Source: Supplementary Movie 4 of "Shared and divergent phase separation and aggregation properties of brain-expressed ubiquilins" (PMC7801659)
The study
The authors compare three closely related human protein quality-control proteins, UBQLN1, UBQLN2 and UBQLN4, using purified protein fragments, transfected cells and human brain tissue, and ask how each one assembles and how mobile it is within its assemblies.

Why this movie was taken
It is one of a set of live recordings made alongside photobleaching experiments, to look at how puncta behave in cells. HEK-293T cells were transfected with wild-type human UBQLN2 fused to eGFP; bright signal shows where the tagged protein is concentrated. In the photobleaching experiments, cells were imaged 24 h after transfection on a confocal microscope with a 40x water-immersion lens. The file is a very small single-panel crop (20 by 20 pixels, 81 frames), shown in grey. The supplement gives a 2.5 µm scale bar. The frame interval for this movie is not stated, and it is not stated whether any punctum was bleached.

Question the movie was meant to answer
How do UBQLN2 puncta in a living cell behave over time, in position, shape, number and brightness?

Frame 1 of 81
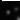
UBQLN2 is a shuttle in protein quality control: its C-terminal UBA domain binds ubiquitin on tagged clients, its N-terminal ubiquitin-like domain docks on the proteasome, and its central STI1 repeats bind chaperones and hydrophobic segments and help the protein self-associate. In other work, purified UBQLN2 separates into liquid droplets through many weak contacts, and ubiquitin binding can dissolve them; in cells it gathers into puncta, more readily under stress or high expression. Here HEK-293T cells overexpress wild-type UBQLN2-eGFP, so signal reports local concentration of the tagged protein. The recording asks whether these assemblies behave like fluids, drifting, fusing and exchanging protein with the cytosol, or like fixed aggregates.

At the start, UBQLN2 is already concentrated in three separate assemblies: a compact, roughly round one, a dimmer, broader neighbour, and a brighter one only partly inside the crop. Little signal lies between them, so the surrounding dilute pool is much poorer in tagged protein, at least at this display contrast. The dim one may hold less UBQLN2 or sit slightly out of focus. Each spans only a few pixels, so the rounded outlines are partly optical blur and cannot by themselves establish a liquid state; motion, contact and merging will be better tests.

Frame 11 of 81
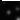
The UBQLN2 assemblies are jostling independently in the cell without yet meeting. The dim one is the most mobile: it first shifts away from its starting position, then swings back and outward, ending slightly farther from the compact punctum (centres about 1.2 µm apart at first, 1.3 µm now). The compact punctum makes a smaller excursion and nearly returns, while the brightest moves a little further into view. Because their separations change, drift of the whole cell or stage cannot explain all of this, although it may contribute. Wandering that reverses suggests confined diffusion in crowded cytoplasm, stirred by motor-driven activity, rather than sustained transport along a microtubule.

The dim assembly's peak fades as it spreads, then sharpens past its starting level around frames 9 and 10 before slipping back. Its summed signal changes little throughout, so it is probably moving through the focal plane, not losing and regaining UBQLN2. The compact one holds its brightness, and its slight outline changes are within optical blur. All three persist, with no fusion or splitting. Mobility alone does not show fluidity, since a solid aggregate could jostle the same way.

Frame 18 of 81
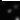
The two smaller UBQLN2 assemblies begin drawing closer together but remain separate. The dim one leads, moving past its earlier range and then swinging inward, while the compact punctum barely moves until the last few frames and then shifts toward it, so most of the closing, from about 1.3 to 1.1 µm, comes late. The brightest comes further into view, but the dim one ends farther from it, so the three are not gathering together. All three share some movement in one direction, so the cell or stage may be drifting slightly, but their differing sideways motions and the shrinking gap require independent movement too. Chance wandering in stirred cytoplasm could bring the pair together; nothing here shows attraction.

The dim assembly spreads as it fades, then partly regains definition while its summed signal stays much the same, which strengthens the out-of-focus reading over dissolution of UBQLN2. The compact punctum ends slightly elongated toward this neighbour, which is also roughly its direction of travel. A soft, deformable condensate could stretch this way, but so could motion during the exposure or optical blur. Dark space still separates the two, so fusion has not begun.

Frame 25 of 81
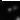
The compact and dim UBQLN2 assemblies keep closing on each other, but they remain two bodies. The compact punctum makes most of its shift in the first few frames, then jitters around its new position, while the dim one continues inward more gradually, so the approach is fast at first and then slows. The brightest assembly moves the other way, sideways and partly out of view, so whole-cell drift cannot account for the shrinking gap. Local stirring or chance diffusion remains sufficient; a shared tether or flow is possible but untested.

The compact punctum's earlier elongation does not last: its outline rounds, lengthens along another axis and rounds again, which weakens the idea that it was stretching toward its neighbour and fits motion and coarse pixels better, though a soft droplet could also wobble. The dim assembly stays diffuse with a slightly clearer core, probably from returning toward focus. The faint haze narrowing the gap is probably overlapping blur, not a bridge of UBQLN2.

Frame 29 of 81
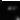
The two smaller UBQLN2 assemblies are now nearly touching, yet each keeps its own peak, so fusion is not established. The dim one does most of the approaching, moving steadily inward until the last step. The compact one then makes a sudden sideways hop that brings them level but barely narrows the gap. The brightest assembly stays almost still through that hop, so it is local cytoplasmic motion rather than drift of the cell. Random stirring could still produce this encounter, although the sustained approach leaves a weak tether or shared flow possible.

Signal between them has risen but remains a trough. Overlapping blur probably explains it, since a thin neck of UBQLN2 would be too small to resolve here. The dim assembly gathers into a clearer core and then weakens, leaving a faint shoulder on its far side. Refocusing, or a second small assembly nearby, could account for this. The compact punctum shows no clear gain in brightness, so there is no sign yet of it absorbing its neighbour's protein.

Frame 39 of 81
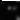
The two smaller UBQLN2 assemblies have met closely without merging. They linger side by side for the first few frames, about 0.6 µm apart, then move apart to about 0.9 µm, mainly because the dim one swings outward, and by the end it has come partway back. The gap darkens clearly as they separate, which supports overlapping blur over a lasting UBQLN2 bridge. Separation and return fit confined wandering in stirred cytoplasm; a rigid link is unlikely, but a loose tether or shared compartment is not. Failure to fuse does not show that they are solid: they may have passed at different depths or never truly touched.

The dim assembly stretches obliquely outward at its widest separation, then regathers into a core with a faint shoulder. It could be a deforming condensate, or two small bodies blurred together. The brightest assembly dims and softens substantially although at least as much of it lies in view, and the compact one dims only slightly. Uniform photobleaching cannot explain this, and defocus is likelier than movement out of view; UBQLN2 loss is unproven. A faint fourth assembly also begins to show at the opposite edge, partly hidden by the scale bar.

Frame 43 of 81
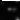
The two smaller UBQLN2 assemblies pass through a second close approach, again to about 0.6 µm, and still keep separate peaks. They first hold apart, then the dim one swings inward as it fades and trails a faint tail. In the last step both shift sideways together, leaving them level with a weakly filled trough between. Some of that last step may be drift of the cell or focus, added to local stirring. Repeated meeting and parting fits wandering within a shared confined region, though a loose tether remains possible.

The dim assembly briefly rounds and brightens before its tail appears, and the compact one abruptly flattens at the end. Soft condensates could deform this way, but a one-frame flattening this small is within what video compression produces, and the tail could be a small second body. The brightest assembly sharpens and regains peak intensity even as slightly less of it lies in view, so its earlier dimming was at least partly reversible, which favours refocusing over permanent UBQLN2 loss or bleaching. The fourth assembly persists at the opposite edge.

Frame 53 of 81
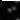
The two smaller UBQLN2 assemblies stay close neighbours but swing around each other instead of fusing. Over the interval the compact one creeps to one side by about 0.15 µm. The assemblies at the two edges shift the same way, the fourth further into view and the brightest out of it, so this creep is probably drift of the cell or stage. The dim one moves against that drift: it wavers out and in, and around frame 51 it hops the opposite way, turning the pair oblique while their centres stay about 0.6 to 0.7 µm apart. That hop must be local motion. Staying near one another while changing orientation fits a loose tether or shared pocket of stirred cytoplasm, though chance could still do it. A clear dark gap at the end again argues against a broad UBQLN2 bridge.

The dim assembly starts faint and spread out, then regathers into a defined core almost as bright as its neighbour. Return to focus is the simplest explanation; recruitment of UBQLN2 is possible, but the compact one shows no clear matching loss. The compact assembly's flattening reverses quickly, so it was not a lasting change of shape. The brightest fades while slipping out of view, so its dimming does not establish dissolution.

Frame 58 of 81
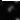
The two smaller UBQLN2 assemblies have come into their closest contact so far, and for the first time their signal is nearly continuous, so this may be the start of fusion. The dim one does most of the approaching: it steps inward over several frames while the compact one stays nearly in place, shifting toward it only in the last step. The brightest assembly also moves the same way then, further into view, so slight drift probably contributes to that step but not to the closing gap.

The joined signal is bent, with a dimmer arm, rather than one rounded body. If these are fluid condensates that have touched, surface tension should pull them into a single, larger spot; docking without mixing or overlap at different depths would let them part again. The compact one has not brightened, so UBQLN2 transfer is unproven. The dim one broadens, fades and shows an uneven core before contact, consistent with defocus, deformation or two small bodies.

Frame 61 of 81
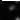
The two smaller UBQLN2 assemblies now look as if they are fusing: they stay joined, and the dim one loses its separate peak. At frame 59 they still form two lobes with a narrow waist, together nearly twice as long as wide. By frame 60 the waist fills and the dim lobe becomes a broad arm, and by frame 61 one off-centre peak remains with a fading shoulder. The compact assembly now does most of the closing, moving sideways toward its partner while the brightest stays almost in place sideways. Drift along the other direction, which brings the brightest further into view, cannot close the gap between them.

A waist that fills and then shortens is what surface tension would do to two touching liquid condensates, and it is the best evidence so far for fluidity. The summed signal falls by only about a tenth and stays far above that of the compact punctum alone, so the dim one has not simply faded out of focus; its UBQLN2 is still there. Overlap at different depths would keep the sum too, and the merged body is not yet round, so mixing is unproven. Lasting unity and rounding would favour fusion, renewed separation would not.

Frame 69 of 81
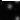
The two smaller UBQLN2 assemblies most likely fuse here. They stay together as one body, the residual arm shortens, and by frame 65 they form a single, compact spot with one central peak. Its length falls from about 1.4 times its width to nearly equal by frame 69. Rounding after contact is what surface tension would do to a fluid condensate. The peak becomes modestly brighter by frame 66, and the summed signal stays close to that of the two puncta combined, as expected if two pools of UBQLN2 have joined, though refocusing could add to the brightening.

The long axis changes direction on the way, with a short-lived oblique stretch near frame 67, so the body may still be relaxing or turning. The hints of two lobes at frame 68 and of a notch at frame 69 are too shallow to separate from video compression. Two docked bodies lined up in depth remain possible, but no dark gap reopens, unlike the earlier encounters. At frame 69 the joined body jumps about a quarter of a micrometre while the brightest assembly stays put and the fourth comes further into view from the opposite edge, so the jump is local cytoplasmic motion, not drift.

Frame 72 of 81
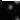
The joined UBQLN2 body behaves more like one fused assembly: the irregular outline of frame 69 fills in, and by frames 71 and 72 the signal forms a nearly round spot with one central peak and only a slight shoulder. Keeping a compact shape without reopening a dark gap favours a fluid body relaxing under surface tension. Two docked bodies lined up in depth could still look this way. Peak brightness changes little, so no further gain of UBQLN2 is evident.

The fourth assembly, faint at the opposite edge until now, comes clearly into view or focus. No bridge links it to the joined body and it was already there before the pair fused, so it did not bud from it. It strengthens at frame 70, before the shared shift of frames 71 and 72, when the joined body moves inward, the fourth assembly holds further into view and the brightest slips farther out, all consistent with drift.

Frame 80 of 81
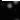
The joined UBQLN2 body stays in one piece and passes through one mild stretch before ending as a compact, brighter spot. It is nearly round through frame 74, becomes about a quarter longer than wide by frame 77 and regathers by frame 79. The compact punctum showed fluctuations this large on its own before the encounter, so the stretch needs no special cause; cytoplasmic stirring of a soft body, slight turning of two docked bodies, or blur would all do. No dark gap reopens, and unity for about twenty frames favours fusion of fluid condensates.

The late rise in peak brightness comes with a rise in summed signal of about a sixth, so tightening alone cannot explain it. Movement into better focus is the simplest cause; recruitment of UBQLN2 from the cytosol is possible but untested. From frame 77 the body moves toward one edge assembly, which does not retreat, so this approach is local motion, with a small shared sideways drift. The assembly at the opposite edge fades steadily, probably leaving the crop or focus; dissolution is unproven.

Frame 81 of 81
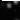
The joined UBQLN2 body stays in one piece to the last frame and is still moving. It shifts sideways by about 0.1 µm, away from the neighbouring edge assembly, and its peak sits toward the leading side. The neighbour brightens without following, so the shift is probably local cytoplasmic motion. The dark gap between them persists, and no second fusion begins. Peak and summed brightness hold, and the slight unevenness of the body is too small and too brief to read as a change of shape.

Over the whole movie, two UBQLN2 puncta wandered, met repeatedly, then joined, rounded up and stayed together for about twenty frames with their combined signal retained. Fusion of fluid condensates is the likeliest reading, but with puncta this close to the optical blur, molecular mixing remains undemonstrated; photobleaching recovery would test internal mobility directly.

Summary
UBQLN2 shuttles ubiquitin-tagged clients to the proteasome. In other work it also self-associates into liquid droplets through many weak contacts, which ubiquitin binding can disrupt (PMC10273310). In this HEK-293T cell, overexpressed UBQLN2-eGFP starts in three assemblies amid a much dimmer cytosolic pool; the compact one appears about 0.45 µm across. Times are frame numbers because the interval is unstated.

Over frames 1–25 the assemblies wander partly independently, and the compact and dim ones draw closer, from centres about 1.2 µm apart. They come within about 0.6 µm by frame 29, separate to 0.9 µm around 36, approach again by 43, and change orientation around 51 with a dark gap between them at 53. At 58, about 0.5 µm apart, their signals become nearly continuous; a waist fills at 59–61, and one compact body appears by 65.

That body rounds further by 69–72, stretches mildly at 77 and is compact again by 79–80, and no dark gap reopens. Stirred cytoplasm probably drives the encounters, and fusion of fluid condensates is the likeliest outcome. A fourth assembly shows faintly at one edge from about frame 31 and comes clearly into view from 70, while the initially brightest one fades at the opposite edge, probably leaving the crop or focus.

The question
Largely. UBQLN2 puncta are mobile, and their relative movements (frames 11–53) exceed what shared drift can explain. The two followed puncta become one between frames 58 and 65 and remain joined to 81; other number changes occur at the crop edges. The joined body goes from nearly twice as long as wide at 59 to nearly round by 69. Its summed signal stays close to that of the two puncta together, so the dim one did not simply fade from view. Brightness otherwise varies reversibly, mostly as focus would make it vary; the late rise in the joined body cannot be read as UBQLN2 gain. The supplement lists this movie as a fusion, and the frames support that, yet docking in line with the optical axis is not excluded. In other work, GFP-UBQLN2 granules in HEK293 cells recover after bleaching, but appearance alone cannot separate liquid condensates from stable aggregates (PMC10933299). Internal exchange, rates and any response to bleaching cannot be judged here.

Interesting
First, the two puncta passed within about 0.6 µm at least twice without merging, and joined only when their centres came within about 0.5 µm. The simplest reading is that the earlier passes never made contact, in the plane or in depth; a surface layer, bound clients or a membrane between them might also delay fusion. Confidence is low; fast volumetric imaging with membrane markers would distinguish these.

Second, the joined body rounded over about ten frames and stayed round within the fluctuations of a single punctum. In the same study's recording of UBQLN4 fission, a joined body keeps showing lobes for about 45 frames and then splits, so sustained rounding, more than mere contact, is what favours fusion here. Confidence is moderate; two-colour UBQLN2 to show mixing and super-resolution imaging would test this, and a known frame interval would allow the relaxation to be turned into a viscosity estimate.

Third, the puncta stayed neighbours through separation and rotation (frames 29–53), suggesting a loose tether or shared cytoplasmic pocket. Chance is possible with one pair, so confidence is low. Tracking many pairs in three dimensions against simulated confined diffusion, with microtubule, actin and organelle labels, would test it.

